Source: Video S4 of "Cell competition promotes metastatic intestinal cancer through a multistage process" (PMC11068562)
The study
The authors grow mouse liver organoids, alone or mixed with mouse small intestinal cancer organoids, and follow both cell populations by live imaging and staining, as a model of epithelial interactions in liver metastasis.

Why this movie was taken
It is a comparison of two kinds of pure wild-type liver organoids, with no cancer cells added, made before the differentiated ones are mixed with cancer cells. Left panel ("Progenitor"): cholangiocyte-derived liver progenitor organoids. Right panel ("Differentiated"): organoids from the same kind of culture after a 15-day protocol towards hepatocyte-like cells. Magenta should be the membrane-bound tdTomato of the mTmG mice, which outlines the cells; it is not a marker of cell state. Organoids are embedded in a basement membrane extract gel. Spinning disc confocal, 20x, 5 µm z-steps; probably shown as maximum projections (not stated for this movie). Printed clock 0 to 70 h, one frame every 5 h. No scale bar seen.

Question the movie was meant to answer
How do progenitor and differentiated wild-type liver organoids compare in their growth over about three days?

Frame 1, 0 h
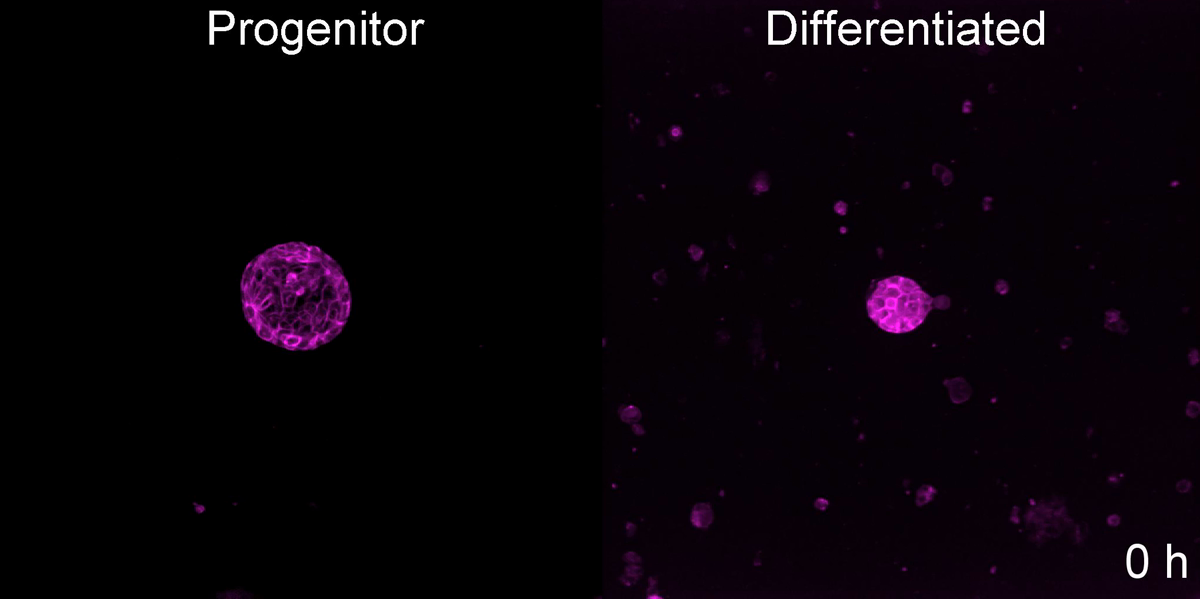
Both organoids are closed balls of liver epithelium held in a basement membrane gel, but they appear to be built differently. The progenitor organoid comes from cholangiocytes, the cells that line bile ducts. In culture, such cells typically form a one-layered cyst with apical sides facing a fluid-filled lumen, and the cyst enlarges as cells divide and pump in ions that draw water after them. Hepatocyte-like differentiation generally means removing some growth signals and adding differentiation cues; a human protocol drops R-spondin and forskolin but keeps EGF and HGF (PMC4313365), so division may slow rather than stop. The movie asks how far that shift changes growth when no cancer cells are present.

At the start, membrane tdTomato outlines many thin-walled cells across the progenitor sphere, with a darker interior that fits a hollow cyst. On one flank cells converge on a point like a rosette, perhaps around a recent extrusion or a local fold. A few bright rounded cells could be dividing or shed; one frame cannot tell. A faint edge of another organoid already shows below it. The differentiated organoid is about half as wide, if the panels share a scale, and its fewer visible cells pack into a compact, brighter ball, probably with little lumen. Its side is drawn out toward a small clinging cell or bleb, and the surrounding gel holds scattered cells, fragments and small clusters, probably losses from differentiation or replating. Growth cannot be judged yet.

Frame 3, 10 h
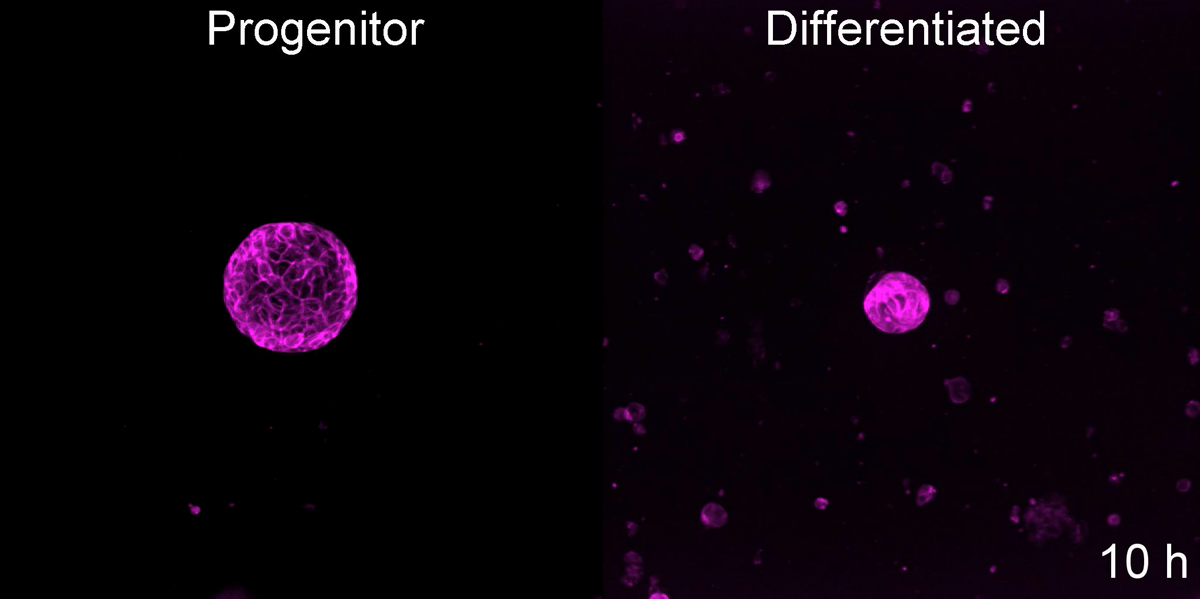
The progenitor cyst is already expanding, and its epithelium keeps pace without visible gaps. Its diameter grows by about a fifth in 10 h, somewhat faster in the second half. For a sphere, that means roughly 1.5 times the surface and 1.8 times the enclosed volume. Fluid secretion into the lumen probably drives much of this, while division and cell stretching supply wall area; overlapping outlines in the projection prevent a cell count. The rosette is no longer evident by 10 h, so it was a passing arrangement or has turned out of view.

The differentiated organoid widens by about 7%, a small gain. Its cells are not static, though: the rounded cobblestone becomes elongated, tightly packed profiles, suggesting rearrangement or rotation of the ball. The clinging body has separated by 5 h and stays alone in the gel; the organoid's side is still drawn out toward it at 5 h, then pulls back so that the ball is round by 10 h. Some scattered bodies are active too: one swells slightly, and another opens a dark centre while a dimmer companion emerges from behind it. Those two are wider than the organoid's own cells, so they are probably small living clusters rather than inert debris.

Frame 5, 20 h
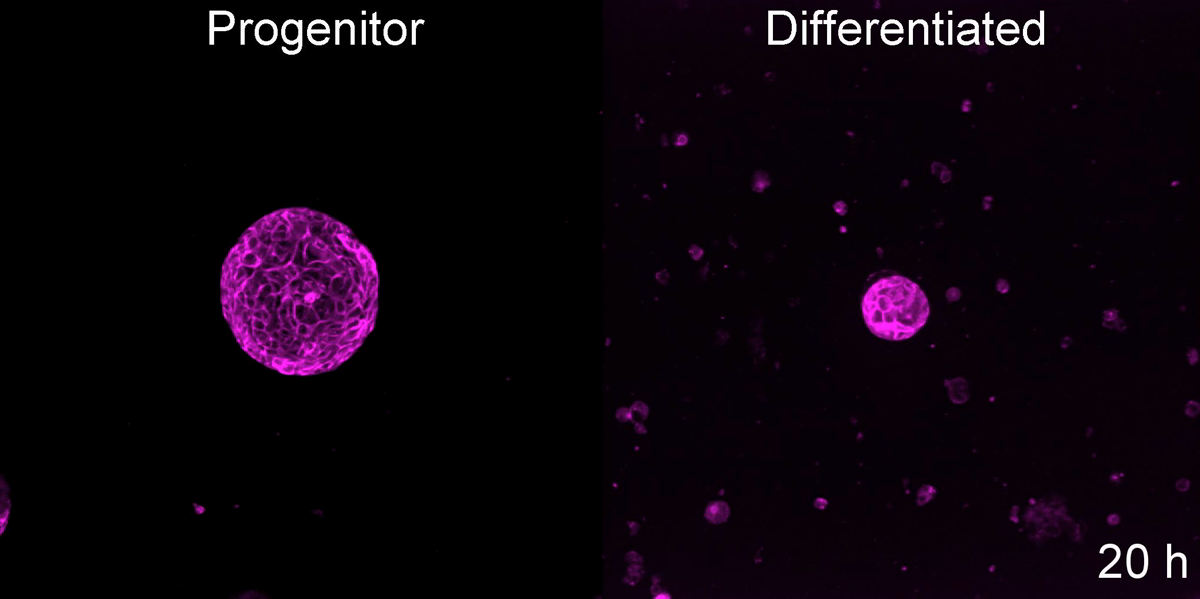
The progenitor cyst keeps expanding at close to its earlier pace, and division is probably helping to supply the wall. Its diameter rises by about a fifth, so the enclosed volume grows about 1.8-fold if it is a sphere. Cell outlines remain dense and small across the larger surface, which fits added cells better than stretching alone, though projection overlaps front and back walls. By 15 h cells converge on a bright compact body that persists at 20 h, perhaps an extruded cell; the earlier rosette may thus have turned back into view, or a new one formed. A folded multicellular fragment appears beside the cyst only at 15 h; because the cyst stays intact, it was probably drifting past. Another organoid's edge enters the field to one side, by growth or drift.

The differentiated organoid widens by about 5%, all of it in the first half. At 15 h its middle shows a darker patch between brighter flanks, and by 20 h rounded, cobblestone outlines lie on one side, so its cells still rearrange or the ball rotates while net growth stays slight.

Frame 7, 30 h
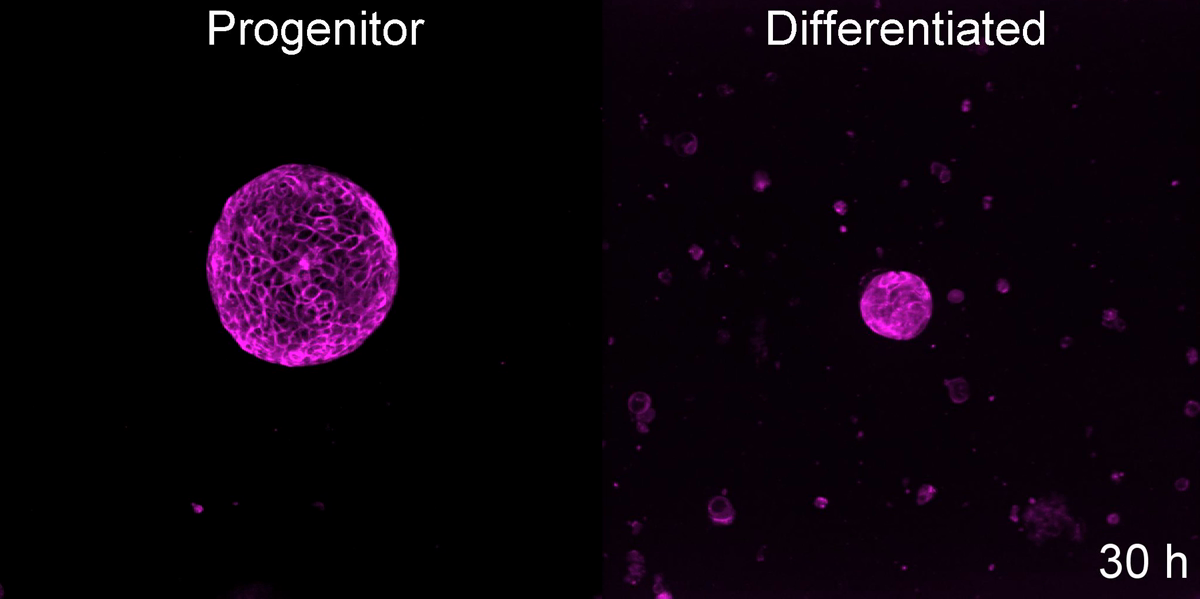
The progenitor cyst keeps inflating as an intact epithelium, widening by about a fifth in 10 h, slightly more in the first half. For a sphere, its volume rises about 1.7-fold. Outlines stay small and closely packed over the larger wall, so division probably continues alongside fluid secretion. The bright compact body stays near the cyst's centre in projection while outlines around it change. It could be shed cells settled at the bottom of the lumen rather than a fixed rosette. The organoid edge at the side shifts at 25 h and is essentially gone by 30 h, favouring drift over growth.

The differentiated ball widens about 6–7%, mostly by 25 h, and repeated small gains in one direction point to slow net growth or swelling. Its outlines again rearrange or turn. Nearby, two scattered bodies inflate by 30 h: one changes from a filled ball to a ring with a bright crescent, and another from a compact body to a wide, thin ring holding a bright mass at one side. A third was already hollow. These rings are wider than the organoid's own cells, so they may be few-cell cysts filling with fluid; swelling, dying cells or clusters are the alternative.

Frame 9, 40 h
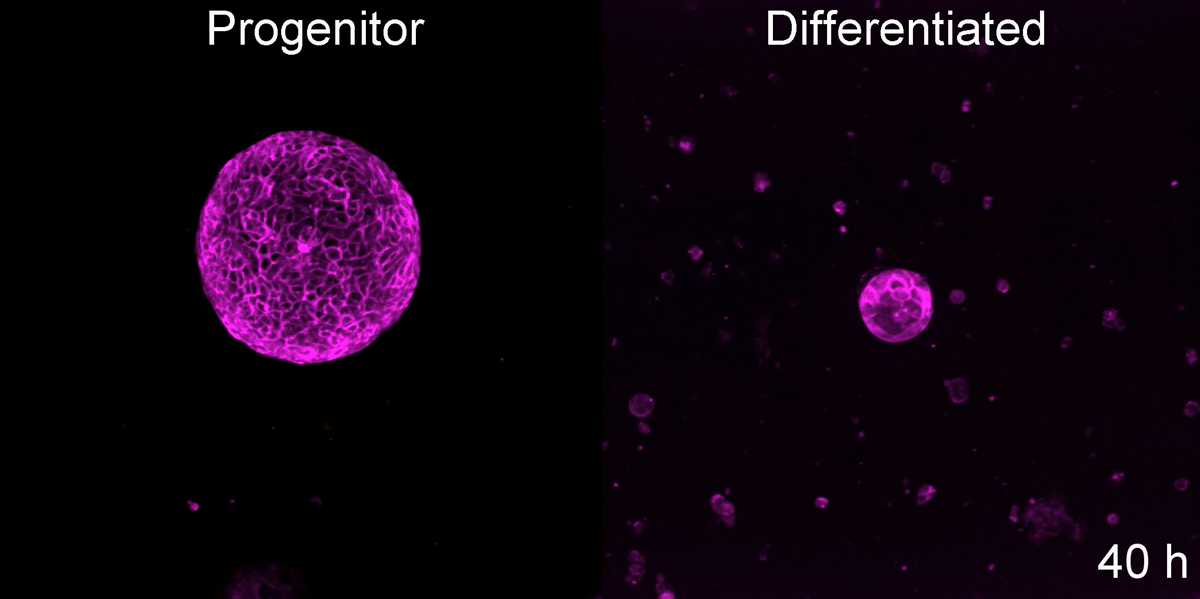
The progenitor cyst keeps inflating at a nearly steady pace, widening by about 8% in each 5 h step, or roughly 1.6-fold in volume over 10 h if it is a sphere. Its wall stays continuous, with small, dense outlines, so division is probably still supplying cells while fluid fills the lumen. The bright compact body again stays near the projected centre as the outlines around it change, which fits shed material resting at a pole of the lumen. The organoid below the cyst, visible as a faint edge since the start, now shows a wider and brighter cap that reaches further into the field, so it is probably expanding too or moving into the imaged depth.

The differentiated ball widens by about 4%. Its interior shows a darker patch with a few bright specks, on one side at 35 h and elsewhere at 40 h, when it takes up about a fifth of the view, with large rounded cells beside it. A lumen may be opening, or a thin side of the ball may be turning. Around it, two of the rings collapse by 35 h: the one with the crescent becomes narrow and folded, the other compact. A third stays inflated and is the only outline left where two overlapped. Leaking or ruptured small cysts would explain the collapses as well as dying cells would.

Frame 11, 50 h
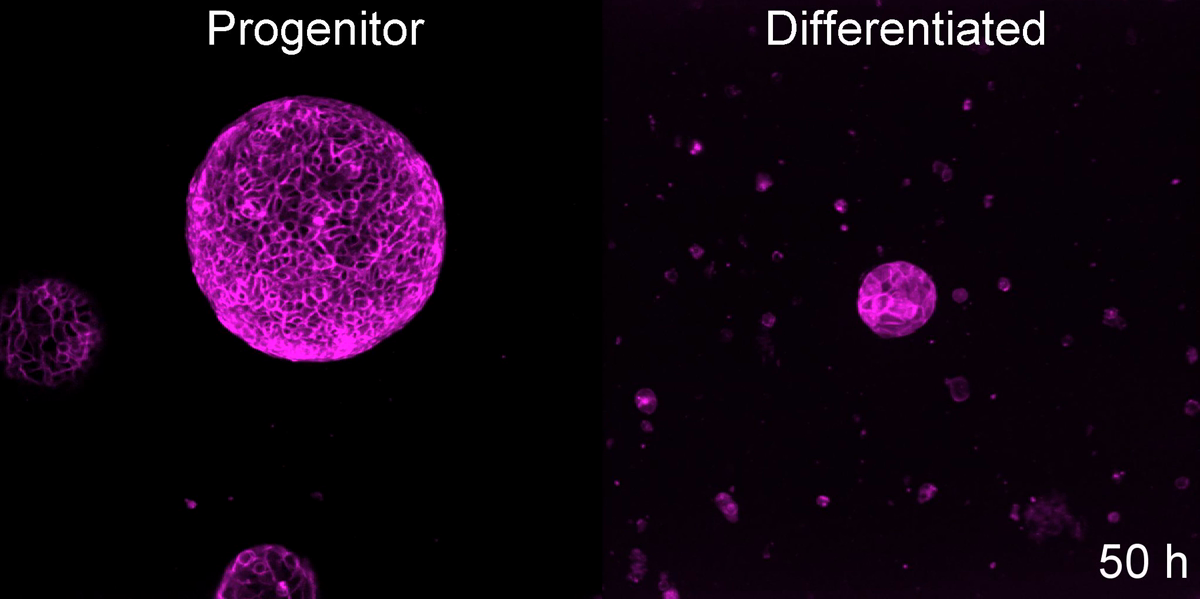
The progenitor cyst keeps inflating behind an intact epithelium, widening by about 15% in 10 h, or roughly 1.5-fold in volume if it is a sphere. Its proportional growth is easing while its diameter gains a similar amount in each interval since 10 h. This would fit fluid secretion scaling with wall area, although gel resistance or slower division could contribute. Small polygonal cells still tile the larger wall, so division probably continues. The bright compact body persists near the centre but looks smaller at 50 h, perhaps shed material breaking down. At 50 h a neighbouring cyst appears at the side where none was seen, and the long-visible one below turns sharp and bright. The side cyst arrives too abruptly for growth, so it or the gel probably shifted into the imaged depth; such a shift could also dim a body at the main cyst's pole.

The differentiated ball widens by about 4%, becoming slightly oval, which continues the slow growth or swelling. The dark, speckled patch persists at 45 h on another side, with cells converging next to it, then cobblestone outlines span the ball at 50 h and the patch is out of view, closed or turned away. One nearby ring fills with bright material while staying round, so it is not simply collapsing; cells may be regrouping inside it.

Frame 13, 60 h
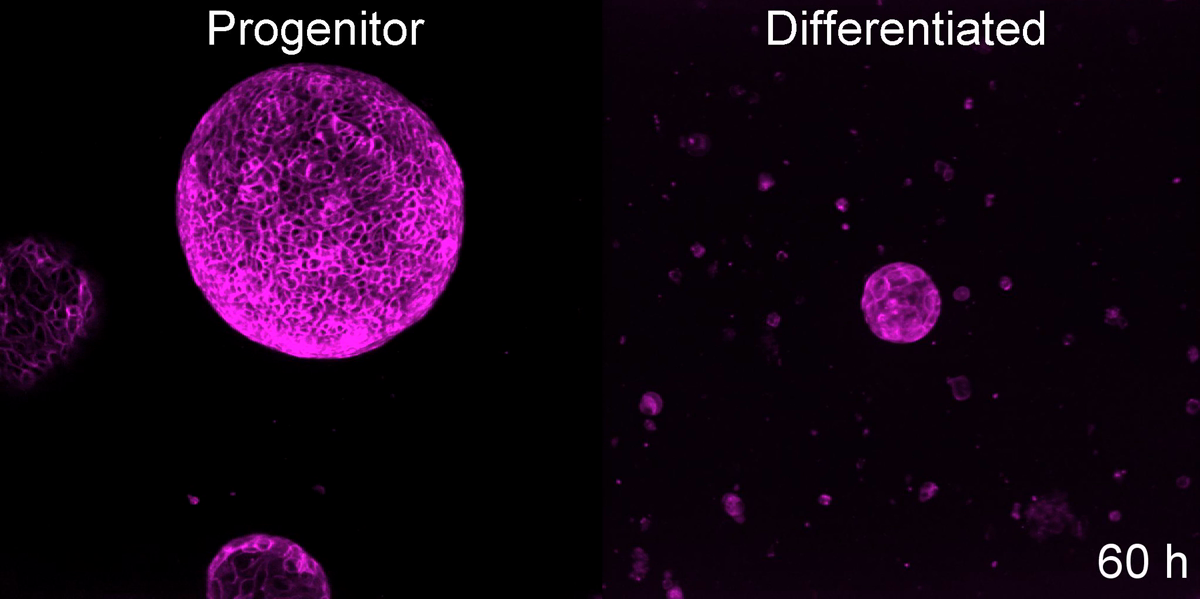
The progenitor cyst still inflates behind a closed epithelium, but its growth is now slowing. Its diameter rises by about 11% in 10 h, roughly 1.4-fold in volume if it is a sphere, with a little more in the first half. The absolute gain is now slightly smaller too, so the near-constant diameter gain described earlier is not holding; gel resistance, slower secretion or slower division could each contribute. The small polygons in the wall become finer rather than stretched, which fits continued cell addition and argues weakly against a stop in division. The compact bright body gives way to a faint, diffuse patch, through breakdown or dispersal of shed material or because that pole has moved out of the imaged depth. The visible caps of both neighbouring cysts also widen, suggesting shared expansion, although movement into the imaged volume may contribute.

The differentiated ball widens by only about 3%, while its outlines again rearrange or turn. Nearby, the compact body that had inflated and collapsed earlier opens again into a dim, wide ring, its bright contents split apart, and the folded one begins to round up. Refilling after collapse fits small living cysts better than a single death swelling.

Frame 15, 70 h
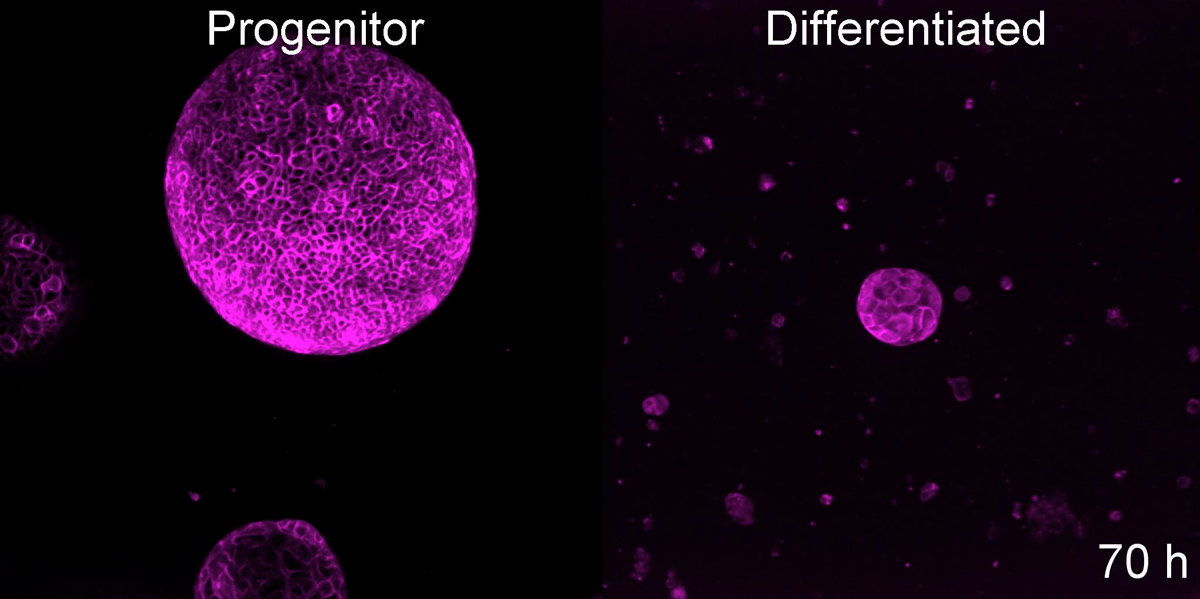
The progenitor cyst keeps inflating behind a closed epithelium, but its growth slows further: diameter rises about 8% in 10 h, or roughly 1.3-fold in volume for a sphere. The absolute gain falls again, confirming the slowdown without identifying its cause. Outlines in the wall become slightly finer still, so cells are probably being added while expansion slows. Several rounded, bright-rimmed cells stand out among the small polygons; they could be rounding for mitosis or being shed. The lower neighbour's visible cap widens, while the other retreats from view, so that cyst's earlier widening may have been partly movement.

The differentiated ball shows a dark, speckled patch again at 65 h, like the one seen around 40–45 h; by 70 h large cobblestone cells span it and it is slightly oval, wider but no taller. A lasting thin side or small lumen that turns in and out of view is thus possible. Over 70 h it has widened nearly 1.4-fold, with a small gain in nearly every interval, consistent with swelling, cell enlargement or limited division, against nearly threefold for the progenitor cyst. Differentiation is thus associated with strongly reduced expansion, probably through both less proliferation and less lumen filling. One nearby ring collapses by 65 h for the second time and reopens partly by 70 h, while the formerly folded body swells smooth; such cycles fit leaking small cysts, though damaged cells remain possible.

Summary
The progenitor organoid behaves as a growing epithelial cyst: a closed sheet, with membrane tdTomato outlining its cells, surrounds what is probably a fluid-filled lumen. Secretion probably inflates it while division supplies wall cells. Its diameter rises about 1.5-fold from 0 to 20 h, 1.4-fold from 20 to 40 h and 1.2-fold from 50 to 70 h, so expansion slows late. It ends nearly threefold wider, or about eightfold in surface and over twentyfold in volume if spherical. Its cell outlines do not stretch: from 30 to 70 h the visible outline area falls by roughly a third, so added cells must supply much of the wall, although overlapping walls in projection limit the measurement.

The differentiated organoid remains a compact ball, widening about 1.4-fold, or roughly 2.6-fold in volume. Its outlines rearrange or turn throughout; a dark, speckled patch at 35–45 h is out of view at 50 h and a similar one shows at 65 h, so a small lumen or thin side turning in and out of view cannot be excluded. Several nearby bodies, wider than its cells, fill, collapse and in at least two cases refill, which fits small leaking cysts better than simple cell death. The neighbour below the progenitor cyst is faintly visible from 0 h and its cap grows, so it was not a late arrival.

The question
The progenitor organoid grows far more than the differentiated one over 70 h. The 0 and 70 h frames show this best: nearly threefold against about 1.4-fold in diameter. The frames between show that the gap widens steadily, and that the differentiated organoid gains slowly rather than not at all.

The movie answers clearly for these two organoids, but only partly for the populations: it follows one main organoid of each type, starting at different sizes. Fold changes do not depend on a shared scale. Without nuclear or cell-cycle markers, it cannot separate division, cell enlargement and lumen filling. Nor can it show that cell state causes the difference if the media differ: in a companion movie, organoids with another label, presumably cancer cells, widen about fourfold in expansion medium but about twofold in differentiation medium.

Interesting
1. The progenitor cyst expands lopsidedly. Its side facing the lower neighbour ends almost where it began, while its centre moves nearly one starting diameter away; gel specks between them shift only about a tenth to a fifth of that, away from the neighbour. The cyst may be growing toward softer gel or being pushed by its neighbour. Confidence is high for the asymmetry, low for the cause. Beads in the gel and isolated cysts would test this.

2. Wall area grows about eightfold while outlines become no larger and late on smaller, implying three or more population doublings if losses are few. Late slowing with finer outlines points more to limited secretion or gel resistance than to a stop in division. Confidence is moderate. Nuclear tracking or EdU would test division. Low-chloride medium may test fluid filling better than CFTR block: in human gallbladder organoids, full forskolin swelling needed chloride but survived the CFTR inhibitor GlyH-101 (PMC9171199).

3. The differentiated ball changes its visible cell pattern while barely growing, and its cells look larger at 70 h than at 0 h. This could mean whole-ball rotation, cell exchange or hypertrophy; the recurring dark patch would fit rotation. Confidence is low with 5 h sampling. Imaging every 10 minutes with sparse nuclear labels, plus 3D segmentation, would distinguish these and show whether the small bodies nearby leak and refill.

